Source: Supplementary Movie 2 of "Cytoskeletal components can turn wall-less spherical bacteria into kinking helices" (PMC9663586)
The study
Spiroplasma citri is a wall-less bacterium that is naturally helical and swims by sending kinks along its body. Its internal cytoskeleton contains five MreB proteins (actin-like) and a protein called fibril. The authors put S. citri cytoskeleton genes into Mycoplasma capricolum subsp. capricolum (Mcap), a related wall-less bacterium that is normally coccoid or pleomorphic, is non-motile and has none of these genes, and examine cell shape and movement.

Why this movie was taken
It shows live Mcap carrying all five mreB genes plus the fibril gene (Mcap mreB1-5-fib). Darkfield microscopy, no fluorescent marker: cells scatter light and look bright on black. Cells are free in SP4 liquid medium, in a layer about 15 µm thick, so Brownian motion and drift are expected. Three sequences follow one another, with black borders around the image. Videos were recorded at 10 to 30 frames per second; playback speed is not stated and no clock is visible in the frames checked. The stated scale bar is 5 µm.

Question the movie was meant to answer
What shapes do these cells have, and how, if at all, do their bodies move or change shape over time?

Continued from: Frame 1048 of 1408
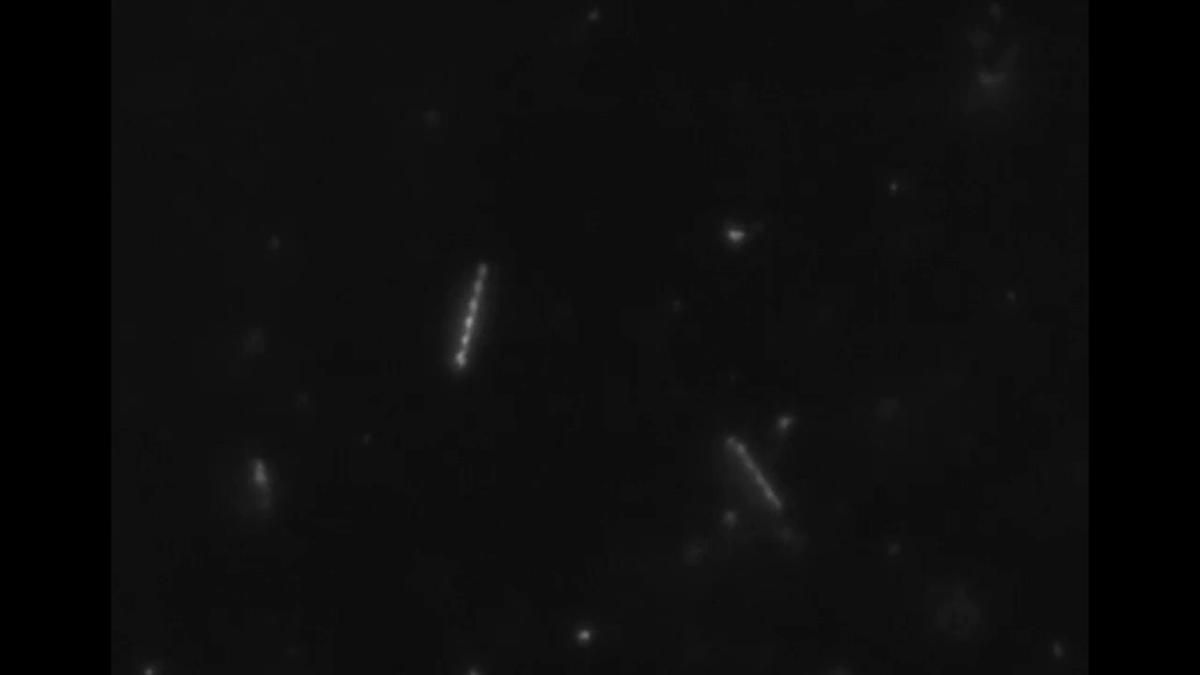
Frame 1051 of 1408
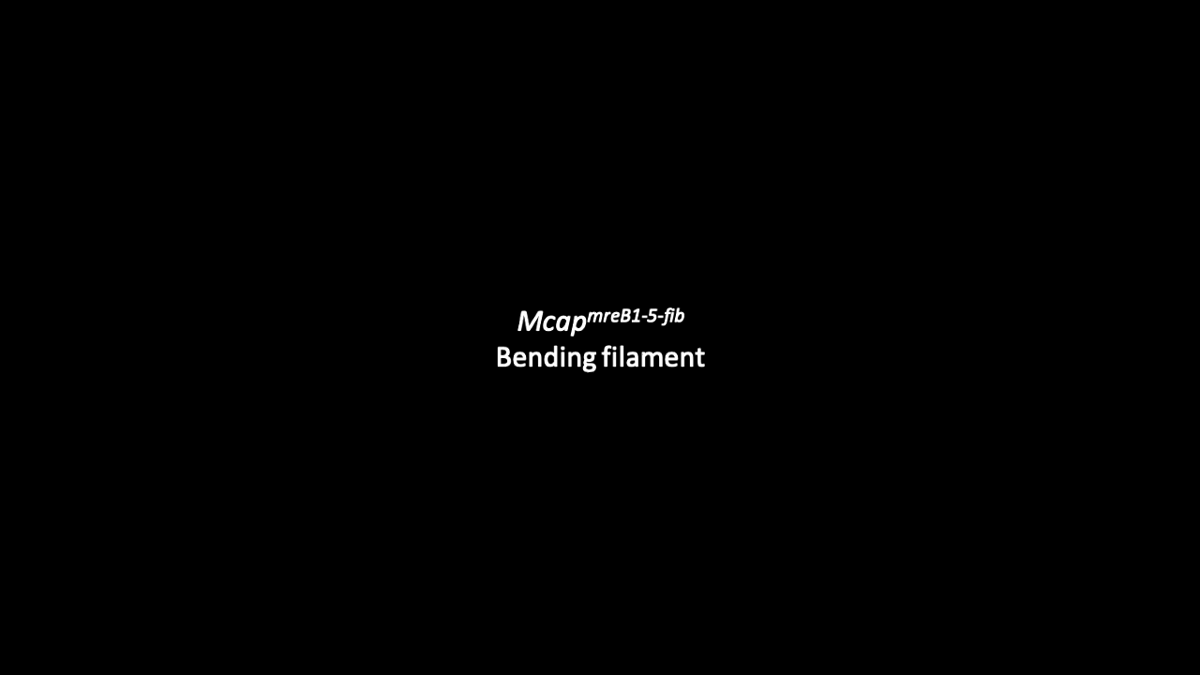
No cell behaviour can be read here: the second sequence has ended, with the non-kinking cell last seen straight and evenly coiled. Throughout that sequence it turned and at times bowed in a smooth arc but never folded sharply, which agrees with the authors' label.

The new title card announces a "bending filament" of the same Mcap mreB1-5-fib strain. This is again their classification, not something yet seen. Choosing "filament" over "helix" and "bending" over "kinking" suggests an elongated cell without a clear coil that changes curvature. If so, elongation, coiling and bending may be partly separable outcomes of the same genes, perhaps depending on how much MreB and fibril assembles and where; that is a guess.

A long, thin, wall-less cell also flexes easily under thermal forces. Repeated bends at one place, or bends much sharper than those of similar neighbours, would support active cytoskeletal bending better than smooth, random undulation would.

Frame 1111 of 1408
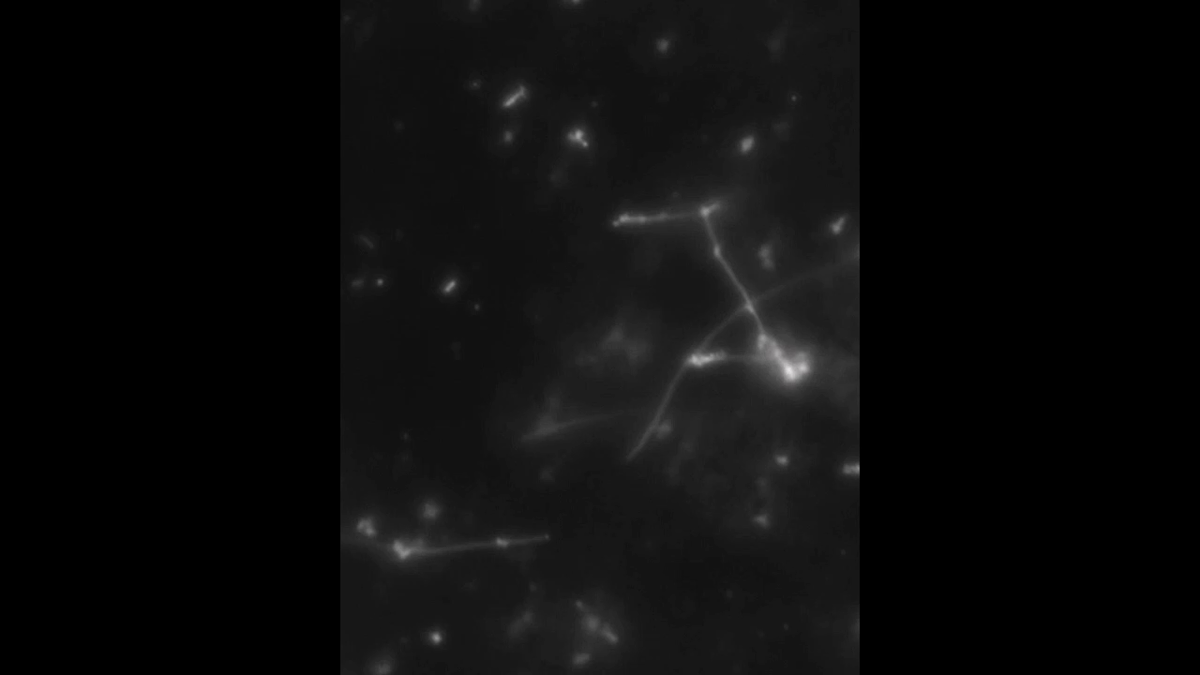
These cells show a third body form from the same genes: very long, thin filaments, far longer than the small compact bodies around them and without a clear coil along most of their length. The MreB–fibril cytoskeleton probably supports elongation here without winding the whole body into a helix. One filament runs from a bright clump, through small knots, to a bright node, where it meets a thicker, beaded arm at an angle of roughly 110 degrees. The arm's spots could be a short coiled stretch, so coiling may be local, but attached small cells would look similar.

A short stub beyond the node means that this corner could be a branch or a junction between cells instead of a bend. A smoother, gently curved filament crosses behind or in front, partly out of focus, and its curve needs only passive flexibility. The clump is probably aggregated cells, which may tether filaments and restrict their drift. One view cannot show active bending; the corner's angle is what to follow.

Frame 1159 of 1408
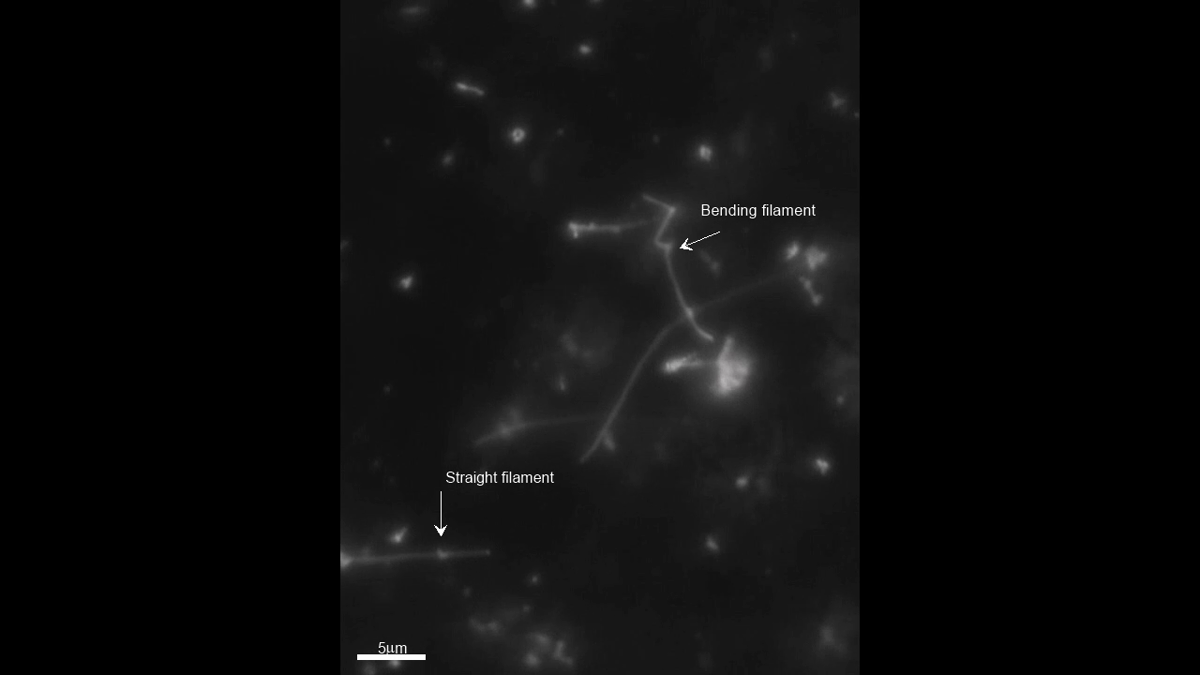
The arrowed filament folds at several separate points while its neighbours hold their shape, so bending here is local. A bend first forms at the knot below its upper corner. The filament then bows smoothly, and the segment above the knot swings to lean the other way. By the end the upper part is a sharp zigzag of straight arms about 2.5 µm long, joined at the knot by a step about 1 µm long. The lower end curls, straightens and curls again, and its tip now appears free of the clump, though tilt could hide a remaining contact.

The labelled straight filament drifts about 4 µm with the rest of the field without bending, and the crossing filament keeps its gentle curve. The same flow and jostling therefore act on all three, although stiffness may differ. Local MreB–fibril rearrangement could produce such folds without a visible coil, but passive hinges moved by Brownian forces are not excluded.

The stub lengthens and points the opposite way, so it is probably the filament's own end; the beaded arm now looks like a separate cell, correcting my branch reading.

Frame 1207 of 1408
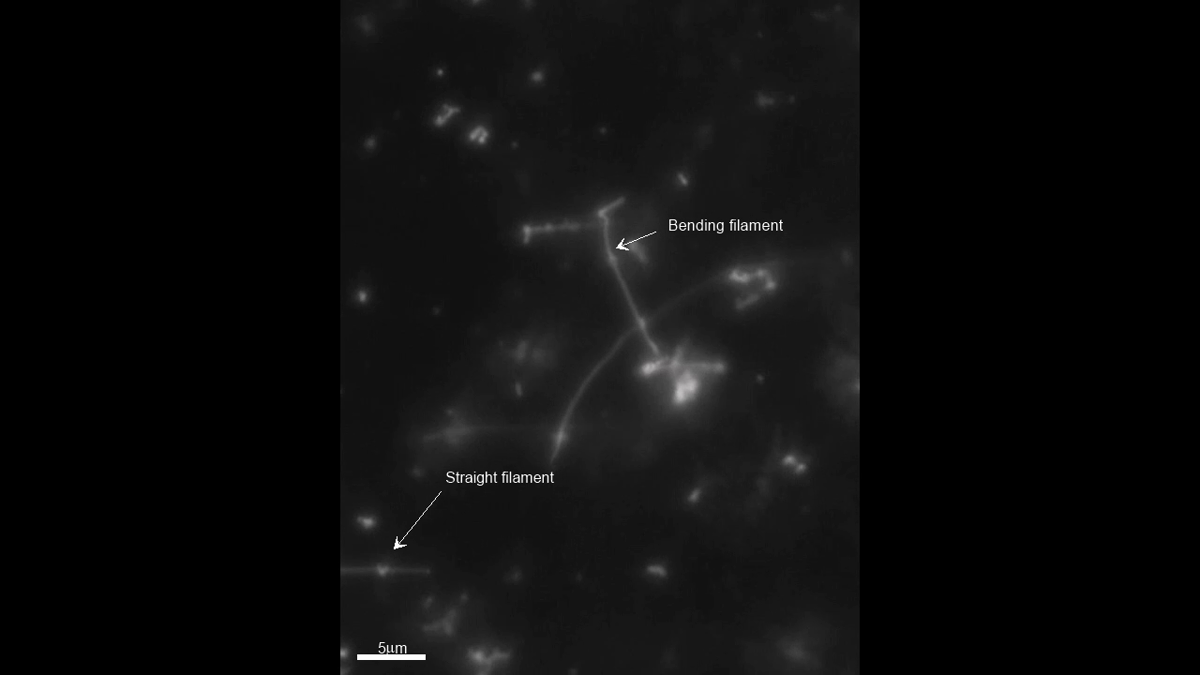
The arrowed filament unfolds its zigzag and partly refolds it, so its bends are reversible and recur at the same few places. The knot below the upper corner opens almost straight, bends again to roughly 140 degrees with straight arms on either side, briefly shows a 1 µm step that mirrors the earlier one, then opens once more. The short end segment swings across to the other side of the corner, looking very short midway, so it probably passed out of the focal plane. The lower end hooks and straightens twice against the edge of the clump; it may touch or stick there for a while, or only overlap it.

Repeated local MreB–fibril rearrangement could drive these changes. However, bending at fixed knots would also suit passive hinges moved by Brownian forces, and rolling about the long axis could flip both the end segment and the step. The labelled filament drifts about 4 µm and stays essentially straight, while the crossing filament only bows gently, so shared flow alone does not explain the folds.

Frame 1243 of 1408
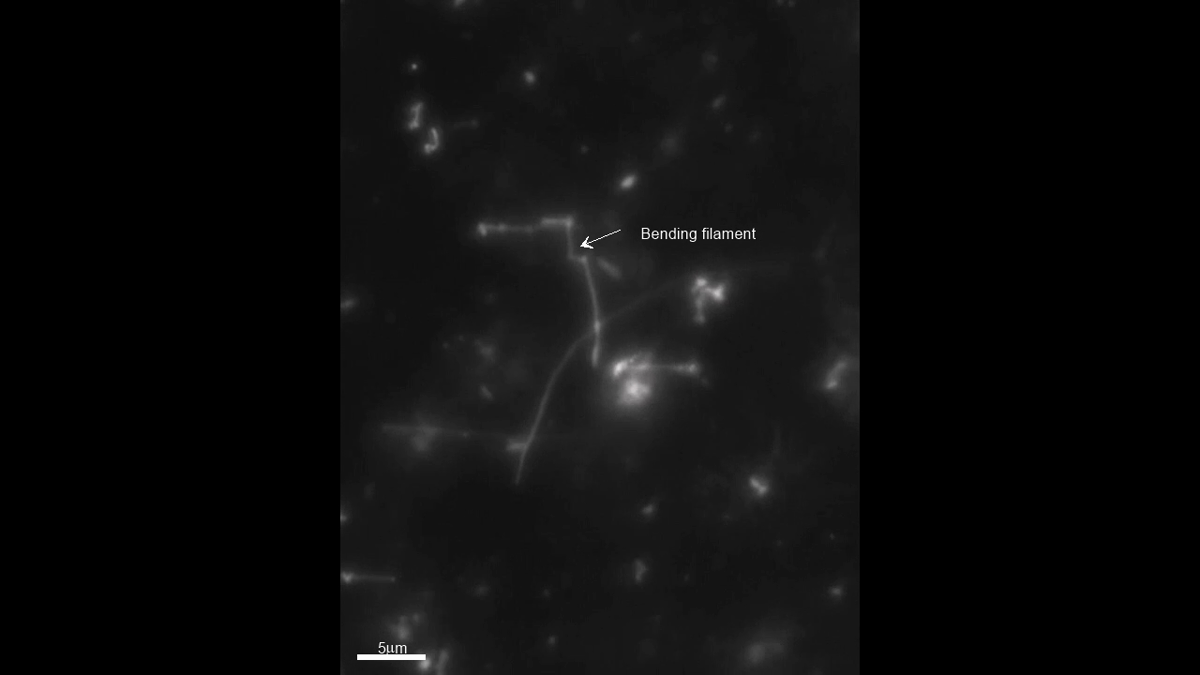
The arrowed filament refolds into the zigzag it made earlier, so particular points along its body seem set up to bend. Its end segment, about 2 µm long, first points to one side of the upper corner, looks very short midway, then reappears on the opposite side at nearly a right angle. Late in the interval the knot below forms a step about 1 µm long, with a sharp bend on each side; the corner lies about 3.7 µm along the body from the knot, as in the first zigzag. Local MreB–fibril rearrangement could produce this. A cell with fixed bends that rolls about its long axis would also flip the end and hide or reveal the step.

Rolling explains the lower end less well: it hooks against the clump, straightens, hooks again, then swings clear, leaving a gap of 1–2 µm. Any contact was therefore temporary, or only overlap. The labelled filament drifts a similar distance but remains straight, while the crossing filament keeps its shallow curve.

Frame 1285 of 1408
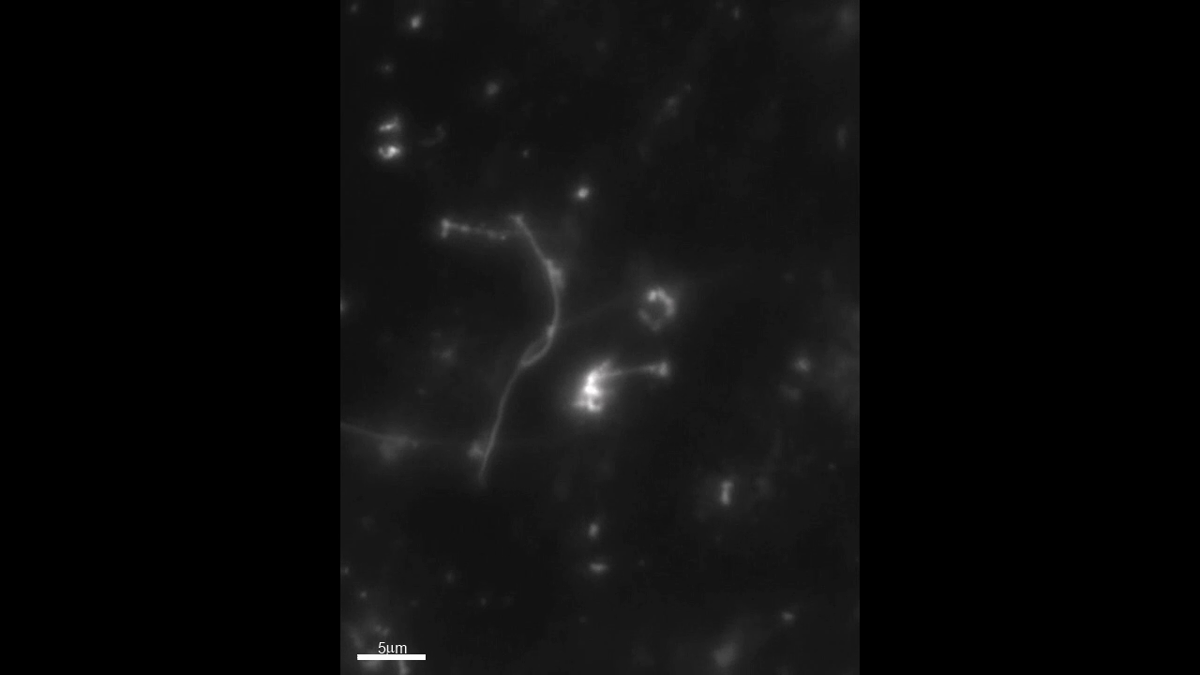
The arrowed filament trades its sharp zigzag for a smooth, C-shaped bow, so its sharp bends are transient, not fixed in the body. The short step at the knot opens first and the upper corner rounds off. The end segment, 1–2 µm long, swings round this corner while the knot bends sharply once more and reopens. Rolling of a rigidly kinked cell would not readily turn corners into one long arc, so some of the change is real bending. Local MreB–fibril rearrangement could fold and release these sites, but a flexible wall-less cell bent by thermal forces or flow remains possible.

The lower end approaches the clump again, hooks, straightens, then curls away until it lies against or across the crossing filament, which supports temporary contact over tethering. A small rod drifts up to the knot and stays there, so some of the knot's brightness may now come from this neighbour. The straight comparison filament has drifted out of view, while the crossing filament keeps its shallow curve.

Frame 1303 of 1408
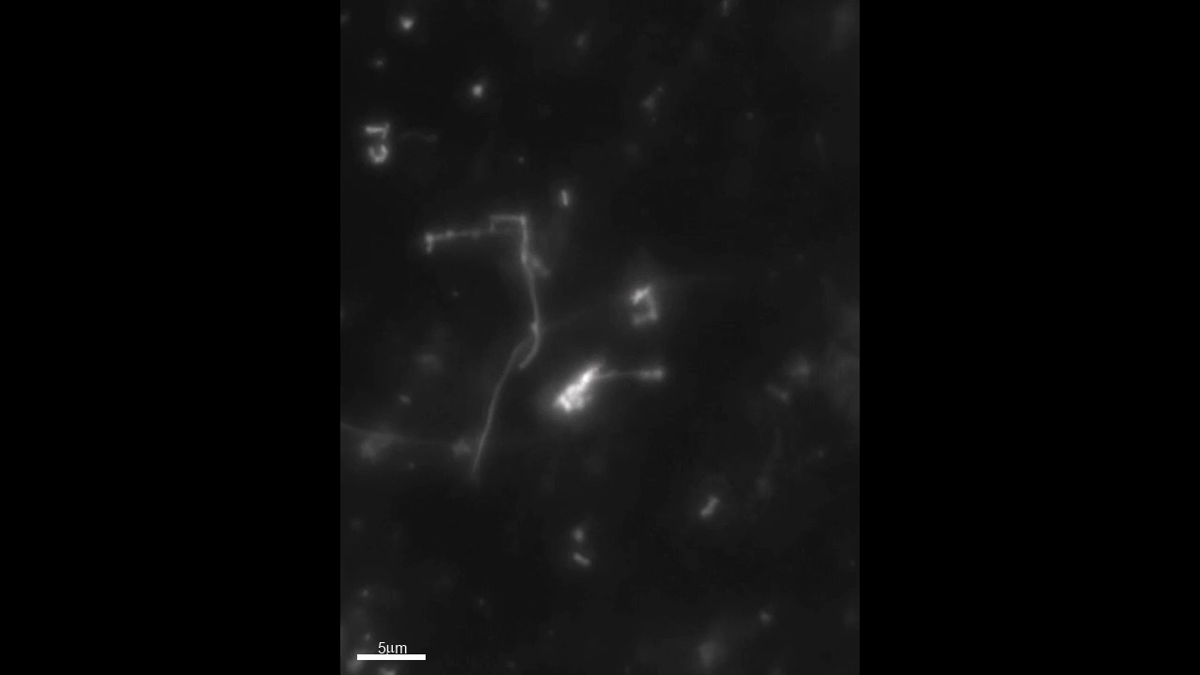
The arrowed filament re-forms a sharp corner near its upper end, showing that it can bend abruptly again after its smooth bow. The end segment, at first barely visible, swings out beside the beaded cell, and the corner settles near a right angle. A second bend then appears beyond it, leaving a straight arm just over 2 µm long and a tip under 1 µm, unless that tip is only the end of the overlapping beaded cell. The corner-to-knot stretch shortens as the end lengthens, so the bend may have shifted along the body, but tilt could do the same. Local MreB–fibril rearrangement remains plausible, not proven.

The lower end straightens and curls again against the crossing filament, which keeps its gentle curve. A nearby ring-shaped cell becomes angular, so it may bend sharply too, or have rotated. The last views are identical even in background drift, probably a held frame, so their stillness says nothing about the cells.

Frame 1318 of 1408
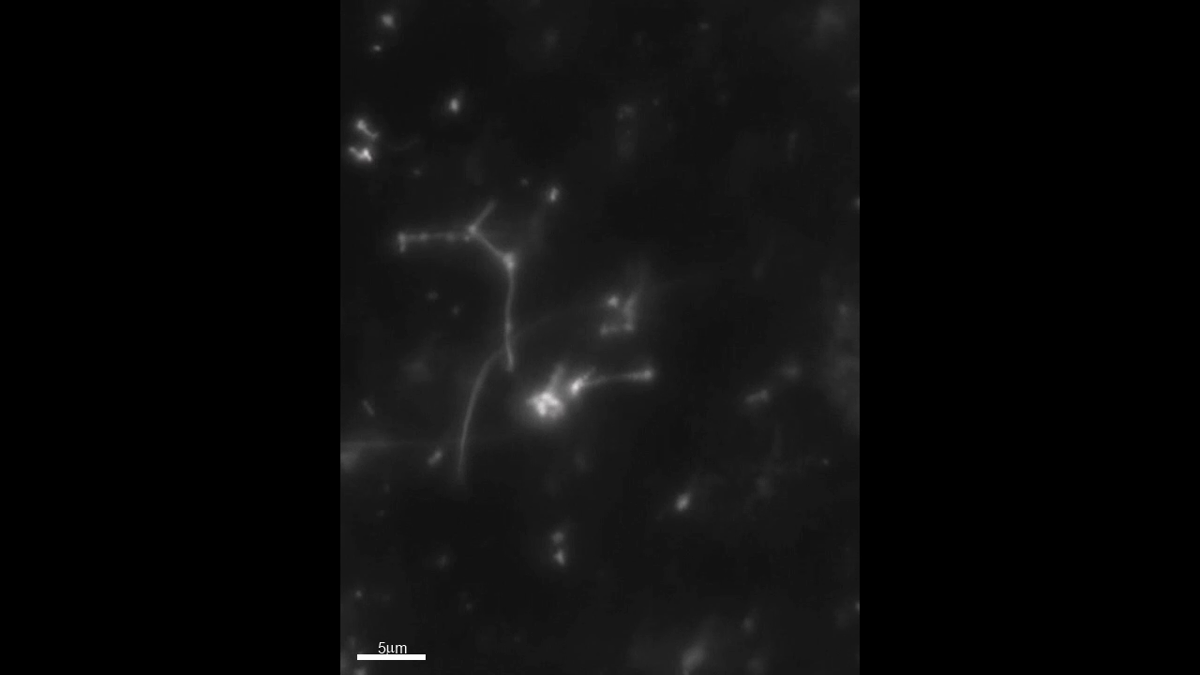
The arrowed filament has again changed which sites are bent. The knot, nearly straight before, now bends to about 135 degrees, while the extra bend near the tip and the hook at the lower end are gone. The upper corner stays near a right angle, but the end segment, now straight and about 2.4 µm long, points to the opposite side. The view was held still and then jumps, and the whole field shifts 1.5–2 µm at once, so these changes fell in a stretch that is not shown and their order and speed are unknown. A half-roll could flip that corner but would only mirror the other bends, so rigid rolling cannot explain everything. From knot to tip the cell still measures about 6 µm, so tilt probably accounts for little of the change.

Separate sites bending and relaxing fits local MreB–fibril rearrangement, though thermal or flow-driven movement of flexible sites remains possible. The beaded cell, again overlapping the corner, drifts about 2 µm yet stays straight with its small hooked end.

The clump has split, leaving a long-armed cell apart from the rest, so these cells were only loosely associated. The angular neighbour still has sharp corners.

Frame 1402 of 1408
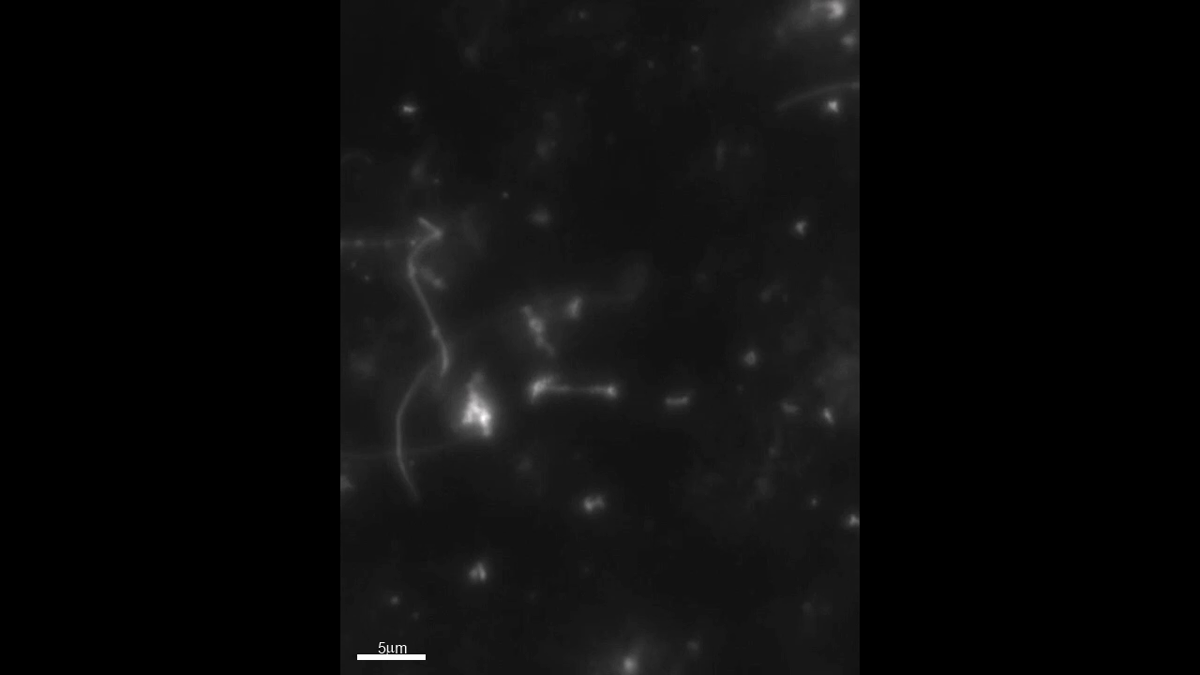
The arrowed filament opens its knot nearly straight, then bends it the other way to about 115 degrees, while the upper corner varies between roughly 80 and 125 degrees, ends near a right angle again, and its end segment flips sides more than once. A short step of about 1 µm beside the knot re-forms twice, as in the earlier zigzags. Half a roll would mirror both bends, so rolling explains more here than I allowed. However, the corner stays bent while the knot is almost straight, and the lower end hooks and then straightens on its own, so separate sites probably do bend. Local MreB–fibril rearrangement could drive this; thermal bending at flexible sites is not excluded. The crossing filament also bows more deeply, smoothly, as a passive filament would.

The small rod eases away from the knot, whose bright spot dims but remains, so part of that brightness was the rod's and part is the filament's own. The angular neighbour separates into two bodies, so it was probably not one bent cell. The long-armed cell stays straight and moves further from the clump. The filament's shift of roughly 5 µm matches its neighbours' drift, so the bending produces no clear swimming.

